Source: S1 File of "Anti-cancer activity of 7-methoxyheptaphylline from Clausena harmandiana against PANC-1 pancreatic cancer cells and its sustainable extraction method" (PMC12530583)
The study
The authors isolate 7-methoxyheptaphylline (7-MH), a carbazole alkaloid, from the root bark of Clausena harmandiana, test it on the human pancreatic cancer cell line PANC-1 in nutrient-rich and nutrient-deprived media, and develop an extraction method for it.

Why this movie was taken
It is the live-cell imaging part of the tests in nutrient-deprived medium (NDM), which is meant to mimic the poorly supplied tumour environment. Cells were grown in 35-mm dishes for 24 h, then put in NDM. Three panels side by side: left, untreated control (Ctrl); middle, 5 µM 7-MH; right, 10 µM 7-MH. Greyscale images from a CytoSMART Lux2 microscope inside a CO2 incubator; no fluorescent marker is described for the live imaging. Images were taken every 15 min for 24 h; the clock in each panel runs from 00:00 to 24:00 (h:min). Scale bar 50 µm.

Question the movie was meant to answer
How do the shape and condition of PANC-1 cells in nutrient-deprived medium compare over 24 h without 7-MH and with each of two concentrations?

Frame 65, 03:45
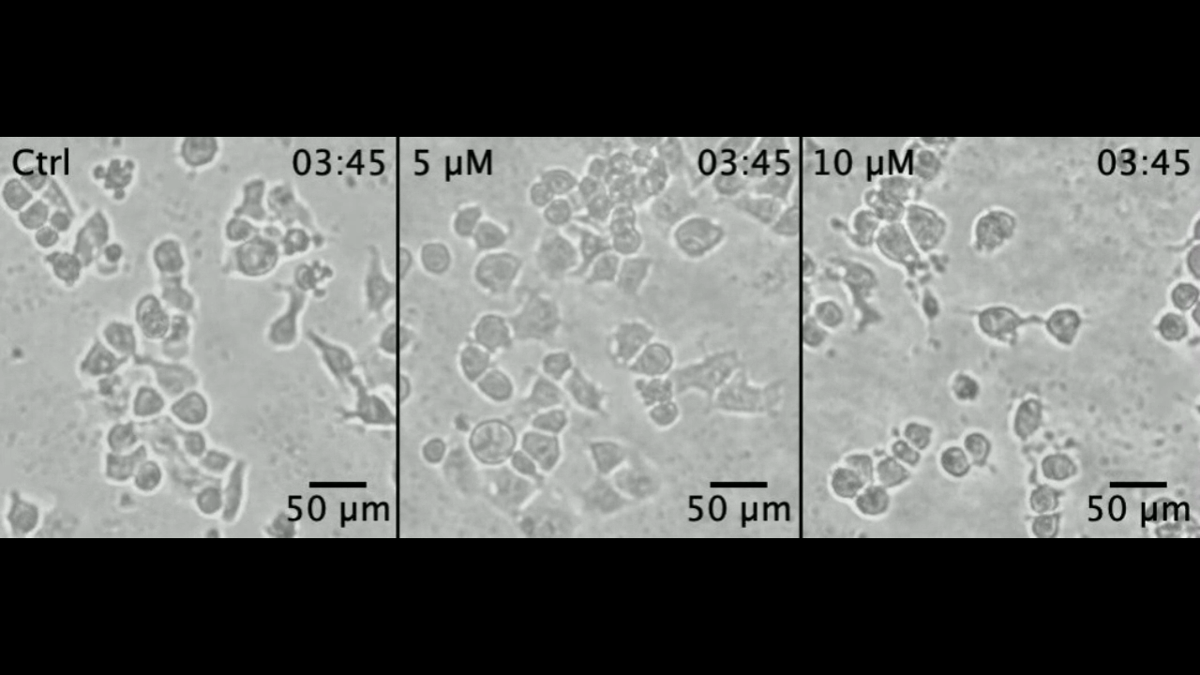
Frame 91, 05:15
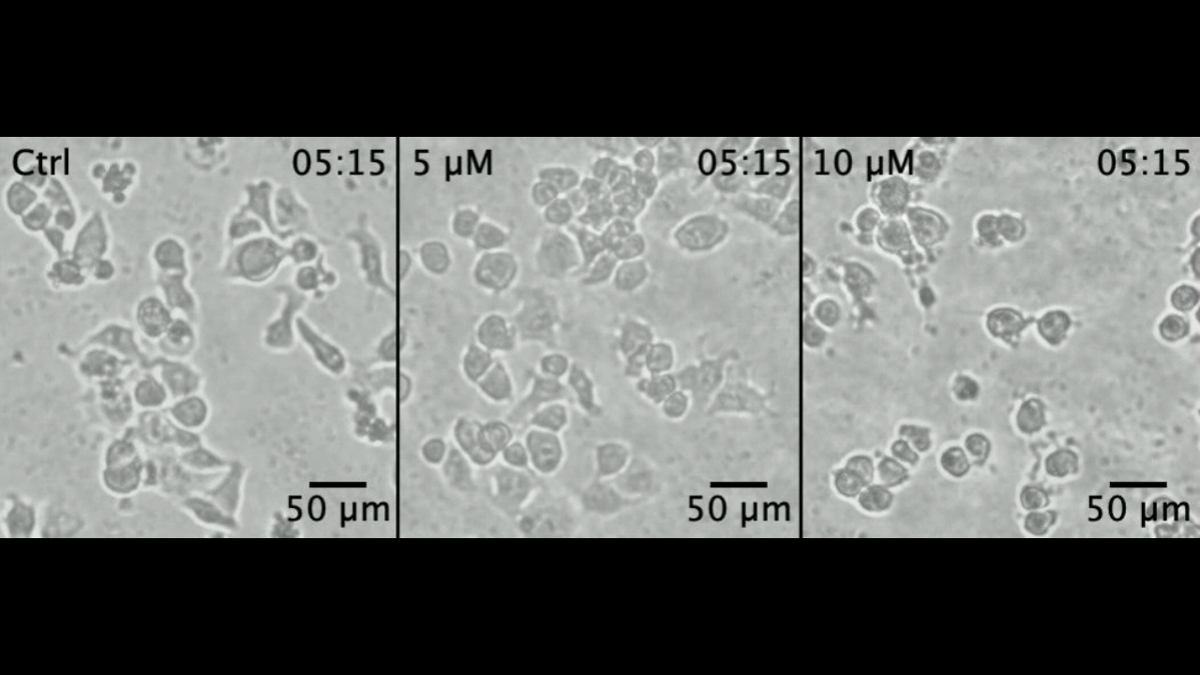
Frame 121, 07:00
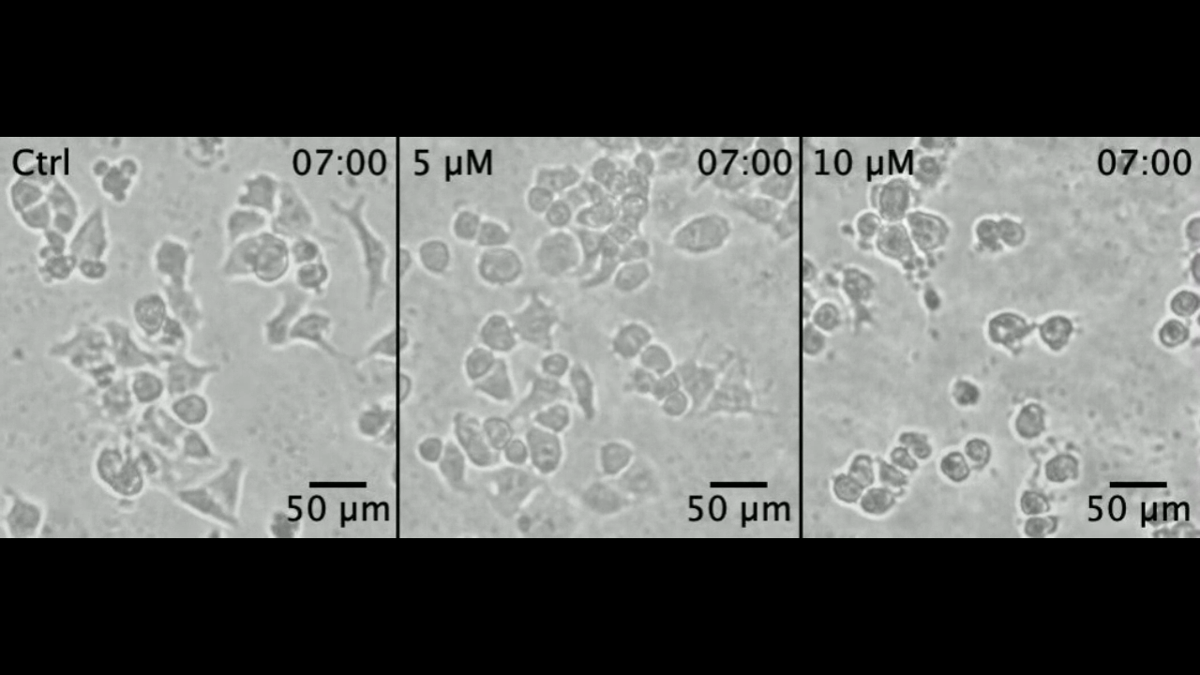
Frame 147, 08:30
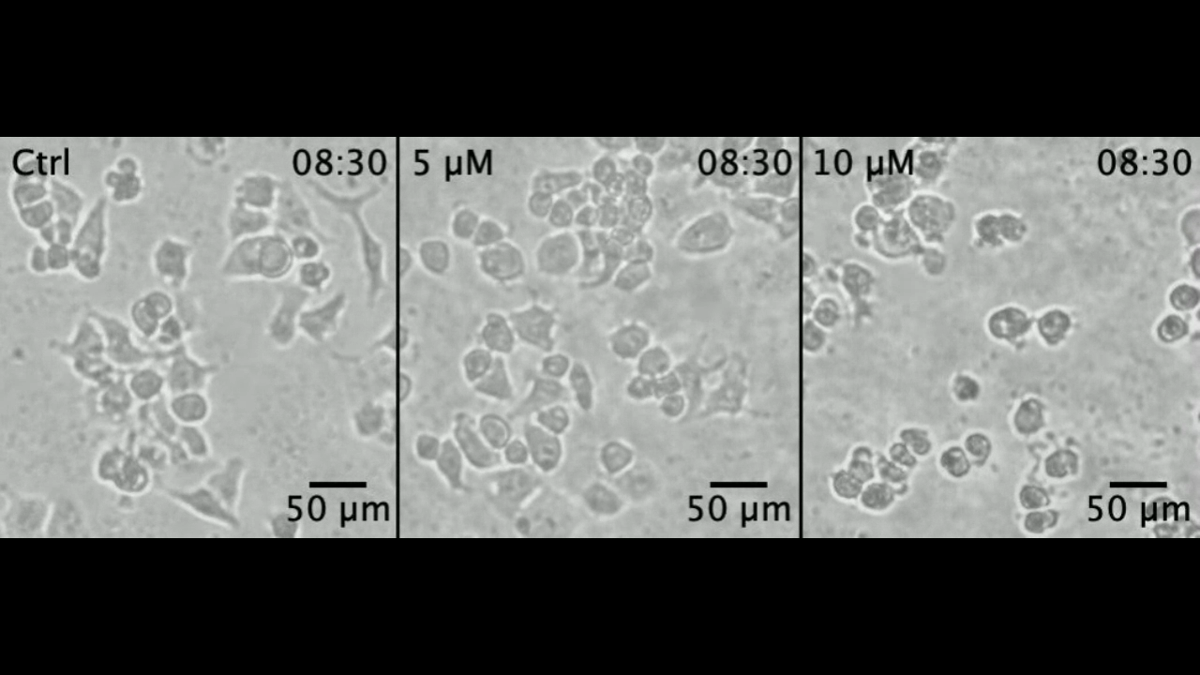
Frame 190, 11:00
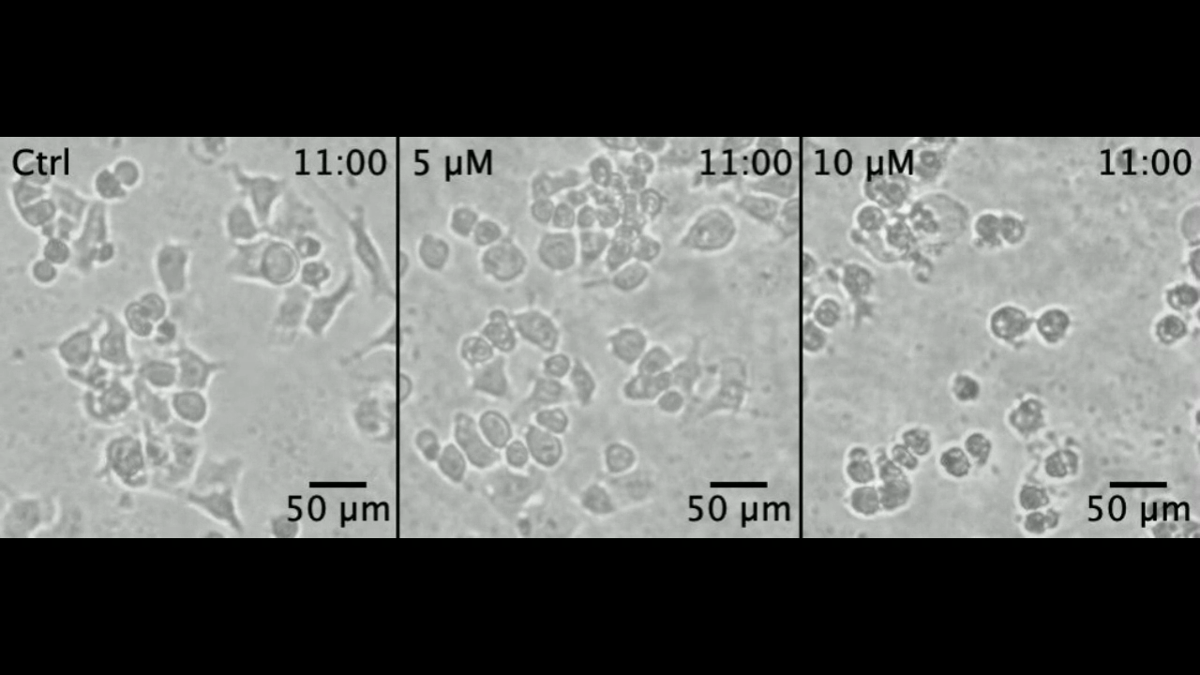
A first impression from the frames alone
Cells stop moving hours before they swell, and the lower dose appears to reach the same arrest later without lysis. Seen: most 10 µM cells are compact and almost static by about 07:00, yet the linked pair and much of the lower cluster show no pale envelopes until about 12:00-15:30. At 5 µM cells round and quieten later and mostly remain smooth to 24:00, while controls keep reshaping. Inference: 7-MH may first stop actin-driven shape change or adhesion, or drain ATP, and membrane failure may come only after a long lag. 5 µM could be a delayed version of the same course or a separate, survivable arrest. The long static phase may be a reversible window.

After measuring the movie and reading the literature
Starved drug-treated cells go quiet before ballooning
In one filmed field of starved pancreatic cancer cells at the higher drug dose, cells rounded up and almost stopped changing shape within about five hours and were seen to balloon or break up only hours later, while in the one lower-dose field they quietened slowly and incompletely.

What cannot be settled comes first. No live membrane dye, energy sensor, caspase readout, washout or replicate field exists for this movie, so cause and reversibility are untested. Two checks went against the first reader: 0 of 6 regions at 5 µM reached the level of stillness that 11 of 12 reached at 10 µM, and measured footprint grew in only 2 of 8 ballooning regions, because the pale envelopes escape the segmentation.

What is seen is narrower but sound. Untreated PANC-1 cells keep reshaping for 24 h without nutrients. At 10 µM 7-MH they retract and round, and after stage jumps are removed, change per 15 min falls below 0.03 by 4.5 h; in control it never does. At 8-10 h, 11 of 12 regions change by 0.001-0.006, and the twelfth was already ballooning. Stillness is not total: 11 of 12 remain slightly above an object immobile from the start, and only 6 of 12 are at or below their own final value. Footprint at 10 h is within 6% of its plateau in 8 of 8 regions. By eye, ballooning or break-up follows in 9 of 9 regions timed, from about 8 h in one cluster to 16-17 h in one cell, mostly 11.5-15 h. Shrinkage of the dark core at 15.75-18.75 h agrees in 5 of 8 and is absent in 3 of 8.

At 5 µM quieting is gradual, first passing 0.03 at 9 h, and incomplete. The higher background there and single fields weaken the dose comparison. The dose is near the half-killing concentration, so a mixed response is expected. Smooth outline does not mean intact membrane: the round 5 µM cells in Fig 3 are ethidium-positive, though stained after fixation.

The paper calls the 10 µM course apoptotic and prints 0, 12 and 24 h. It measures neither motion nor delay in the passages read. The nearest known work describes lytic death as low, stable activity before swelling and rupture; low activity fits this, while compact dark cells fit apoptosis better. Retained GAPDH and 69% p-Akt at 6 h argue weakly against general lysis or complete ATP loss, and that figure repeats identical numbers for two proteins. I lean to early failure with late oncotic swelling (45%) over apoptosis with secondary necrosis (35%). What remains new is the timing for this compound in one field: a new case of a known sequence.

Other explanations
1. Apoptosis then secondary necrosis (the authors' apoptosis, extended): about 35%. For: compaction, some small blebs and buds; caspase-3 cleavage reported for the plant extract in other cancer cells. Against: activity is low rather than high before ballooning in 11 of 12 regions, unlike published apoptosis. Untested: caspases.
2. Reversible actin or adhesion block with living cells: about 15%. For: retraction and rounding come first; p-Akt largely present at 6 h; 11 of 12 regions stay above the dead floor. Against: no recovery seen in the 10 µM panel. Untested: washout.
3. Membrane already leaky during the quiet phase (a timing question, compatible with the explanations above): about 25%. For: 5 µM cells are ethidium-positive at 24 h with few balloons. Against, weakly: GAPDH in 6 h lysates. Untested: live dye.
4. Imaging artefact as the source of the order: under 5%. Against: immobile object, moving control, shift-free analysis.
5. Field, density or contrast difference as the source of the 5 versus 10 µM contrast: about 20%. One field per dose, with different density and background change.

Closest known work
Nearest: PMC6994697 (passages read). Same: label-free activity score; lytic death shows an initial decline, a low stable phase, then swelling and rupture. Differs: prostate cell lines, other drugs, caspase and PI dyes. Left as new: only the timing for 7-MH in starved PANC-1, in one field.
PMC5666428 (passages read): starved PANC-1 ATP loss; nuclear shrinkage and PI-positive necrosis shown in starved A549. No live shape timing in passages read.
PMC10657445 (passages read): permeabilization after metabolic death, induced by swelling; other cells and triggers.
PMC12252234 (passages read): same imaging system and medium, other compound; shrinkage and rounding within 12 h, blebbing after 24 h; no motion or lag in passages read.
PMC4109319 (passages read): blebbing then swelling within hours; no long static phase in passages read.
PMC9047449 (passages read): label-free apoptosis versus necrosis by shape; no such pause in passages read.
PMC8720079 (opened): my search words returned nothing on this lag.
PMC13256403 (passages read): extract and 7-MH in other cancers, apoptosis markers.

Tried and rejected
Change without jitter rejection gave false peaks at 6-8, 12-14 and 21 h, though some 12-14 h change is real (0.09 in a shift-free interval). Footprint segmentation failed as a swelling timer (2 of 8 above +15%; unstable for the top pair, reference sd 0.15). Frozen-frame explanation rejected: shift-free 10 µM intervals keep background change and slow local events. My first draft gave a lag of 3-11 h and counted the dead object among nine footprint regions; recounting the same outputs gives 3-12 h from a 5 h start (up to about 14 h from each region's own first quiet interval) and eight regions.

